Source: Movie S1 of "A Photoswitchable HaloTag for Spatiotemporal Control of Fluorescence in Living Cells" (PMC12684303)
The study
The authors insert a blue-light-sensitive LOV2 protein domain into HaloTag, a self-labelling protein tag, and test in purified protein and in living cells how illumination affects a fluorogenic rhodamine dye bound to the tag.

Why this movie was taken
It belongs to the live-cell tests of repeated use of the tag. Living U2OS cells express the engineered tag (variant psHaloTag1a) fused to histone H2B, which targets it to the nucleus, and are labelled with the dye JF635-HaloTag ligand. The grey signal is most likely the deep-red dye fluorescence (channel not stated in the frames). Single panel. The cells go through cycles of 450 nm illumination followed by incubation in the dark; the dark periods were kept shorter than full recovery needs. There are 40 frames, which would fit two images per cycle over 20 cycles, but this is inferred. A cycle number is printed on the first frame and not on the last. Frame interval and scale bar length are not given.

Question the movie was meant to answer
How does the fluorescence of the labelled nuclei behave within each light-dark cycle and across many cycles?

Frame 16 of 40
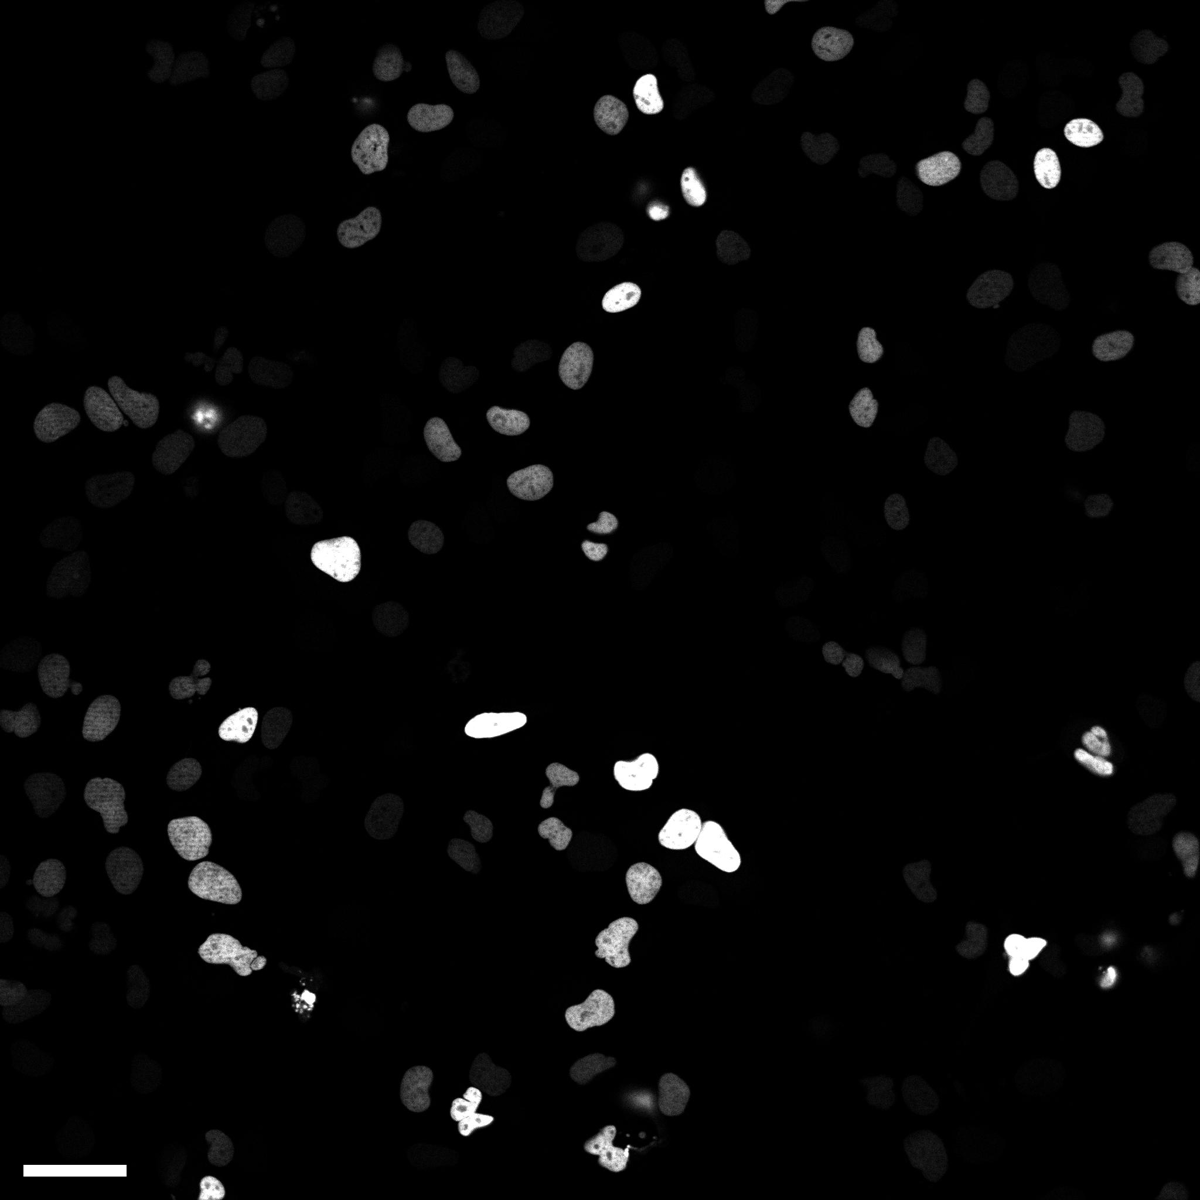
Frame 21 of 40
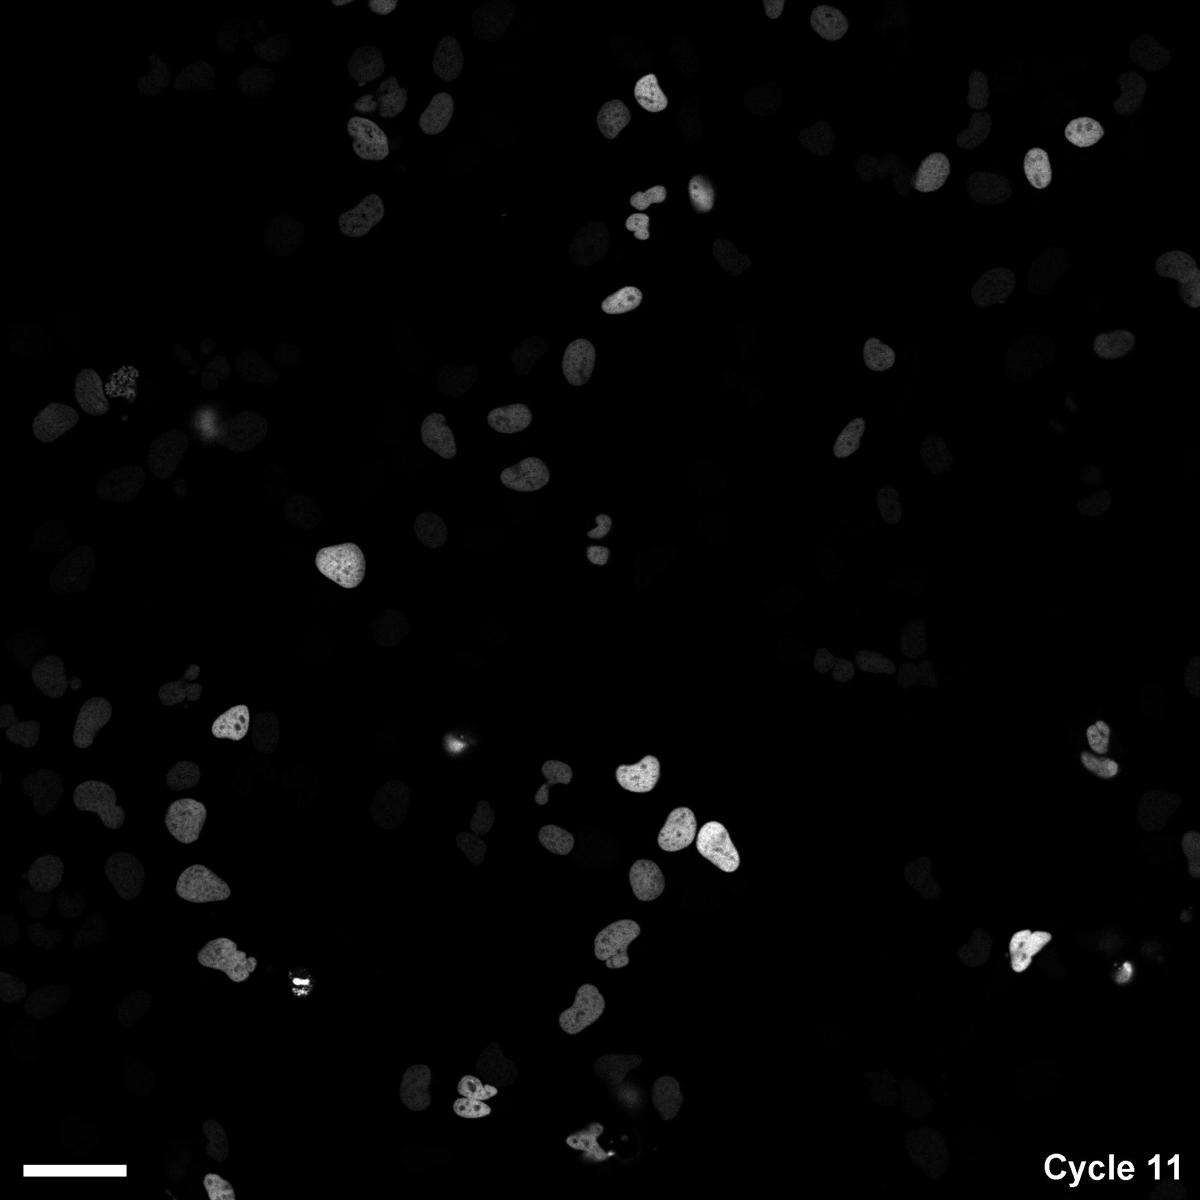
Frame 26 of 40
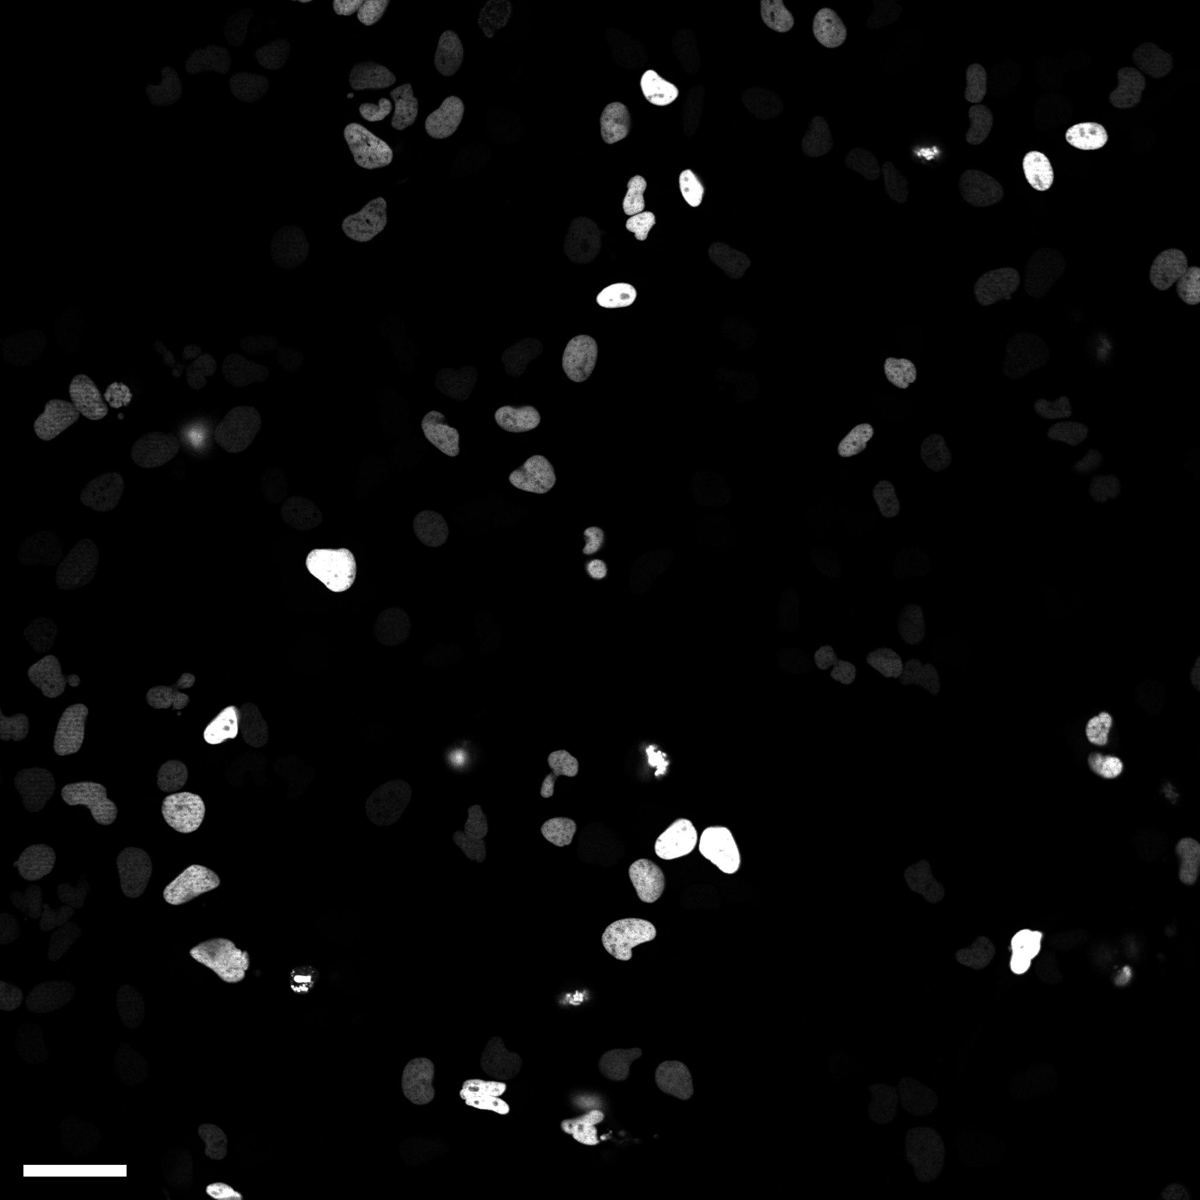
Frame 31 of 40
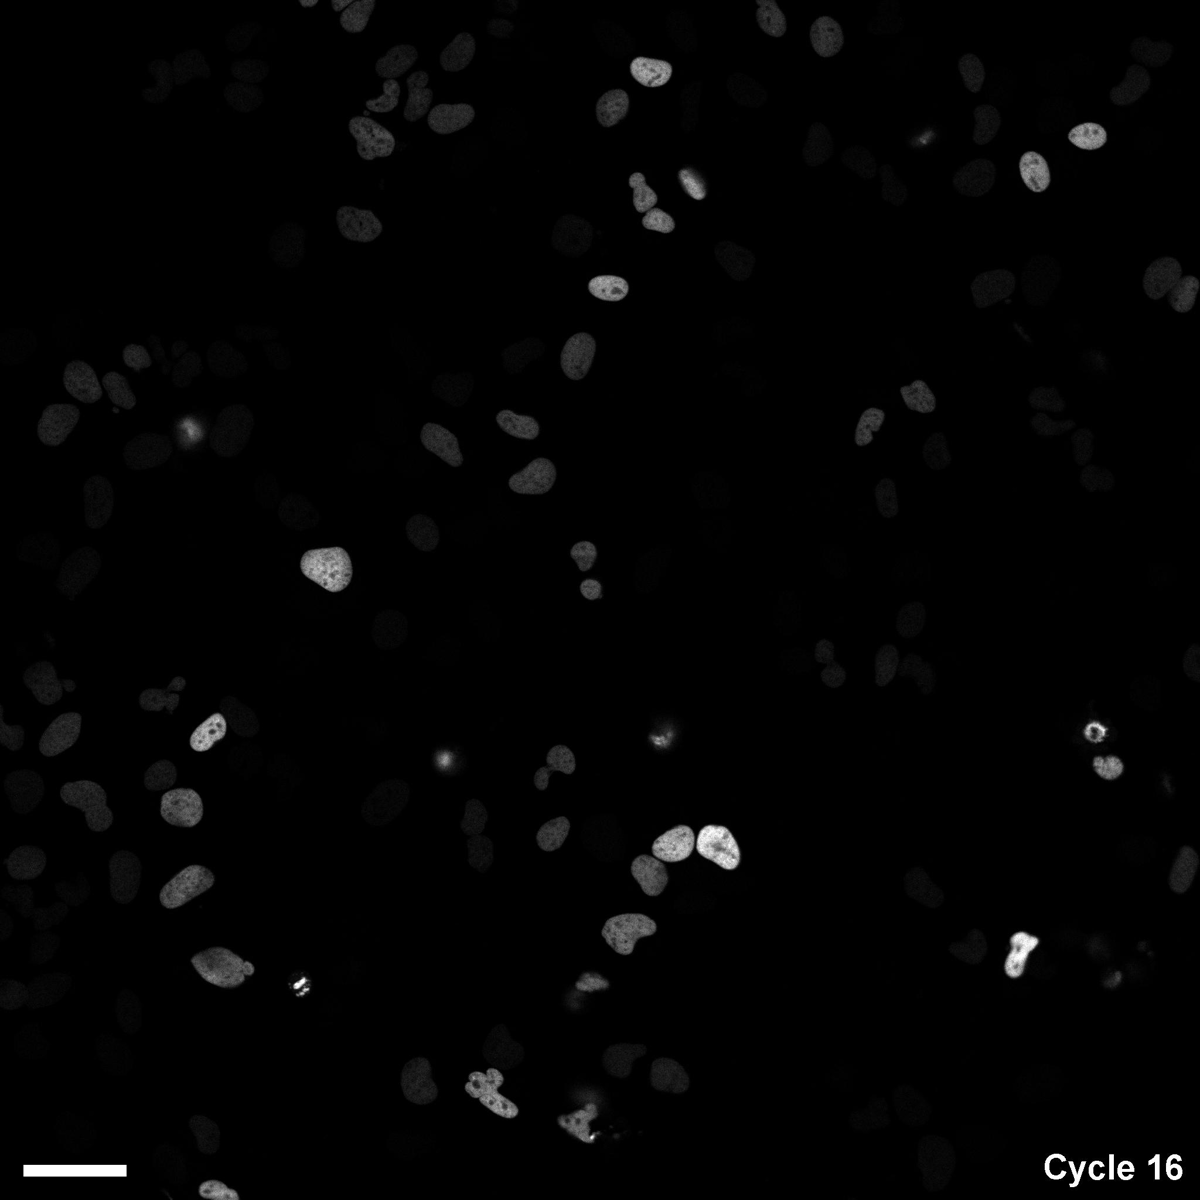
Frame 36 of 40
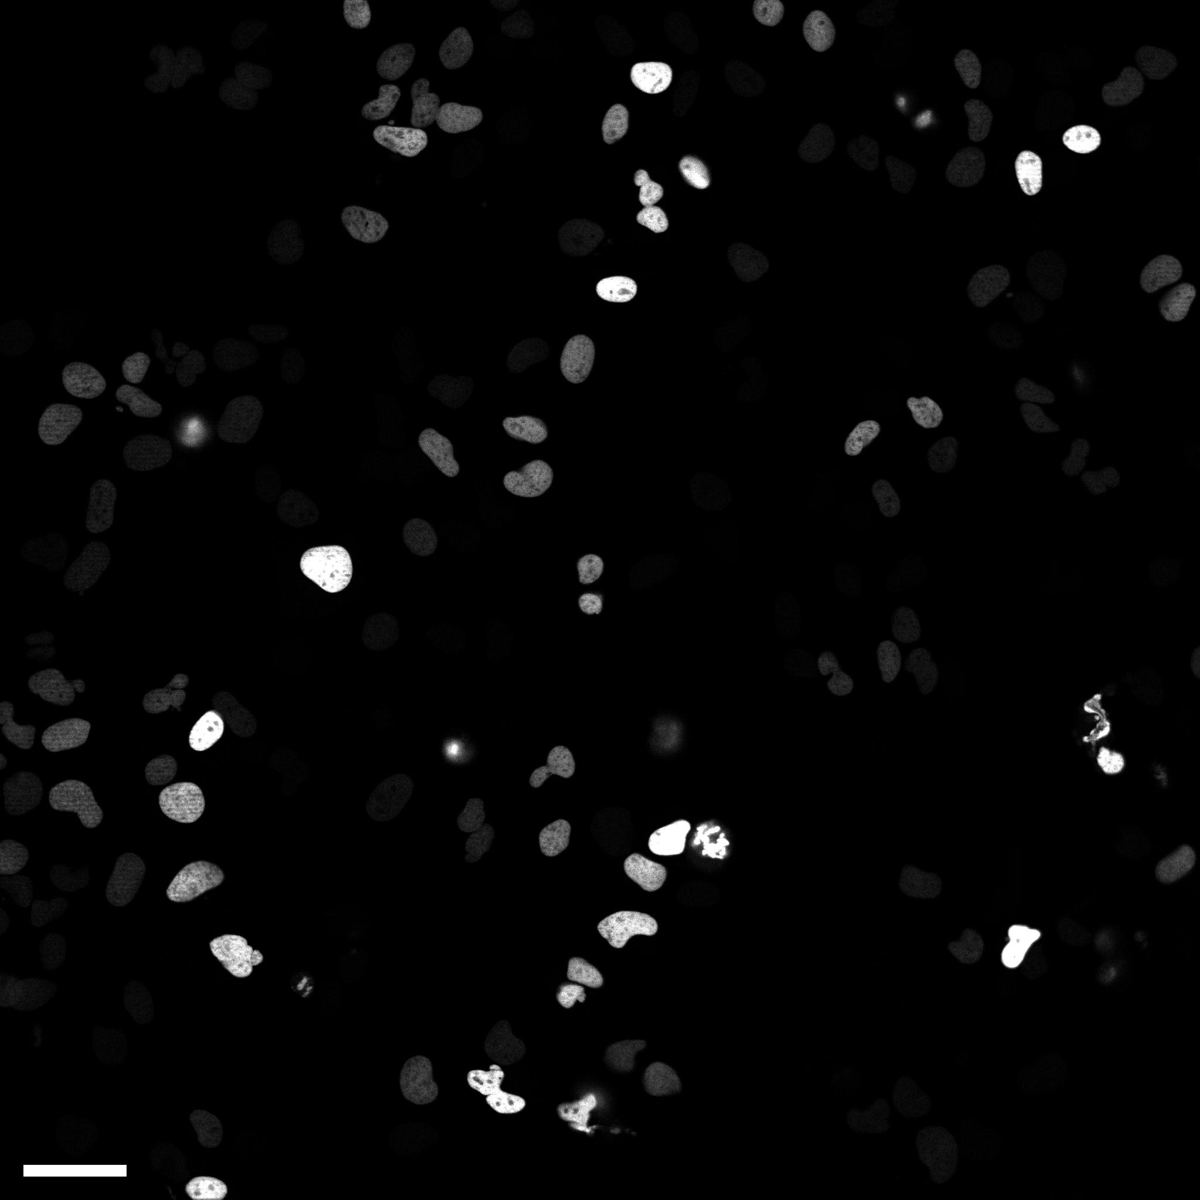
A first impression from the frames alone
A metaphase-like arrest lasts about ten cycles and ends by fading, with no daughters seen. Seen: a smooth nucleus is clumped by frame 13. It forms a dense bar with chromatin clumps on both sides by frames 17-18 and keeps this arrangement through about frame 28. It then shrinks and dims and is almost gone by frame 37, while neighbours keep switching. A lower-centre nucleus nearby condenses at frames 25-26, splits by frame 28 and has two nuclear outlines by frames 34-36, so mitosis can finish in this dish within a few cycles. Known: unattached chromosomes near the poles keep the spindle checkpoint active. Inference: this is checkpoint arrest with polar chromosomes that ends in death, detachment or loss of focus.

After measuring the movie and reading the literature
A stuck dividing cell freezes, shrinks, and vanishes
One cell starts to divide but never visibly separates its chromosomes: within about three light-dark cycles they lock into a fixed pattern, and the cell later shrinks, fades and drops from view, which looks more like a cell dying during division than one held alive for ten cycles.

Not tested: death, spindle poles, checkpoint state and cause. There is no death marker, z-stack, unlit control or second movie, and this is one cell.

The event is real. A smooth nucleus condenses into threads at frames 13-14, and by 16-18 forms a bar with a cluster of chromatin on one side and specks on the other. The figure is recognisable in every frame to 36; then only a blur remains, and no daughters appear. About 15 other cells divide in roughly 1-5 cycles.

The reading needs changing. I asked whether the chromatin keeps moving, as in a living arrest. From 14 to 18 its fine structure matches the next frame no better than a mirror image does. From 20 to 36 it matches well in 8 of 8 frame pairs (0.82-0.94 against 0.44-0.66), outside the bar too. Five frame pairs from four cells that later divided exceed their mirror by at most 0.06. One small, bright, rounded cell that also never divided (K) behaves like the target (0.92 against 0.78). The target shrinks from 35 to 30 to 23 pixels, and from 29 to 35 its dark-state signal falls about 70% with edges sharp, while tracked nuclei keep switching. I favour a failed mitosis ending in death, static after about 3-5 cycles.

Against this: the dividing controls are blurrier, which lowers their score; size and dark-state signal are nearly steady to about 28; longer gaps match less well (0.49-0.74); and the final step, an 87% loss with blur from 35 to 37, is loss from the plane. A living arrest until 28 remains possible.

Four or five other cells stay condensed or rounded without anaphase for at least seven cycles. Failing cells were brighter before mitosis (5 against 15, p=0.005), but not against other bright cells (5 against 5, p=0.31), and dim failures would be missed.

The source paper uses this movie only for fatigue. Fig S16 shows no loss of viability after one hour of light, which speaks against strong toxicity but does not examine mitosis or 20 cycles.

The parts are known: blocked metaphase cells with scattered or polar chromosomes die or exit (PMC3149067), and blue light prolongs mitosis in H2B-labelled cells (PMC10620154). What is left is one more case, and a caution that long cycling runs contain failing mitoses.

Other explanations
1. Living checkpoint arrest with polar chromosomes from 18 to 28, then death (first reader's view), about 25%. For: plate-plus-clumps layout, stable size and OFF signal to about 28. Against: fine pattern locked apart from rotation.
2. Live arrested cell drifting out of the optical section, about 15%. For: abrupt blur and 87% loss from 35 to 37; many rounded cells here blur. Against: sharp edges while the signal falls about 70% before that.
3. Missed anaphase out of plane, under 5%. Same bar at every frame to 36.
4. Apoptotic fragmentation from the start, about 5-10%. For: specks, wedge-shaped cell. Against: thread-like chromosomes at 14 and an ordered plate.
(Rival 1 overlaps with the 75% above, which covers death at any time.)
Cause is untested. Cells without anaphase were brighter before entry (OFF median 81, n=5, against 8.7, n=15; p=0.005; p=0.014 without Z; p=0.056 without Z and K). Against: among cells above 20 the difference is gone (5 against 5, p=0.31); 5 of 10 such bright cells divide; dim failures would go unseen.

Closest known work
Nearest: PMC3149067 (passages read): extended metaphase arrest in HeLa and RPE1 gives scattered or polar chromosomes persisting 8-25 h, then death with hypercondensed chromatin or exit. Same: plate plus off-plate chromatin, long duration, loss. Differs: induced by drug, RNAi or mutant. Left as new: one uninduced case in a photoswitch test, and the early locking of the pattern.
PMC10620154 (passages read): strong 488 nm light prolongs mitosis and delays alignment in RPE1 with an H2B tag; no cell death there.
PMC12738901 (passages read): 475 nm delays clear at about 60 J/cm2 in CHO.
PMC11503488 (passages read): rhodamine-HaloTag on H2B in U-2 OS causes DNA damage under 560 nm; no mitosis readout in the passages read.
PMC9101661 (passages read): review; unaligned chromosomes delay anaphase by up to a few hours.
PMC4868679 (passages read): death in mitosis after taxol.
PMC7058016 (abstract only): photodamaged AsLOV2 makes more singlet oxygen.

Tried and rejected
Misplaced crops in checks were redone. Global focus or bleaching as cause of fading: rejected. Fig 4i's 12% fall as mainly bright cells leaving focus: not supported, tracked nuclei still lose 7-13%. Brightness-dependent arrest: not significant among bright cells (p=0.31), and brightness does not predict duration among completers (rho 0.25, p=0.37). Absolute cell size as a death marker: dropped; blurred metaphases are also 27-32 px. Loss of photoswitching in the dying cell: suggestive only. Non-bar control for J and L26 gave negative values (-0.38, -0.45), i.e. registration failed, so I rely on the mirror null.

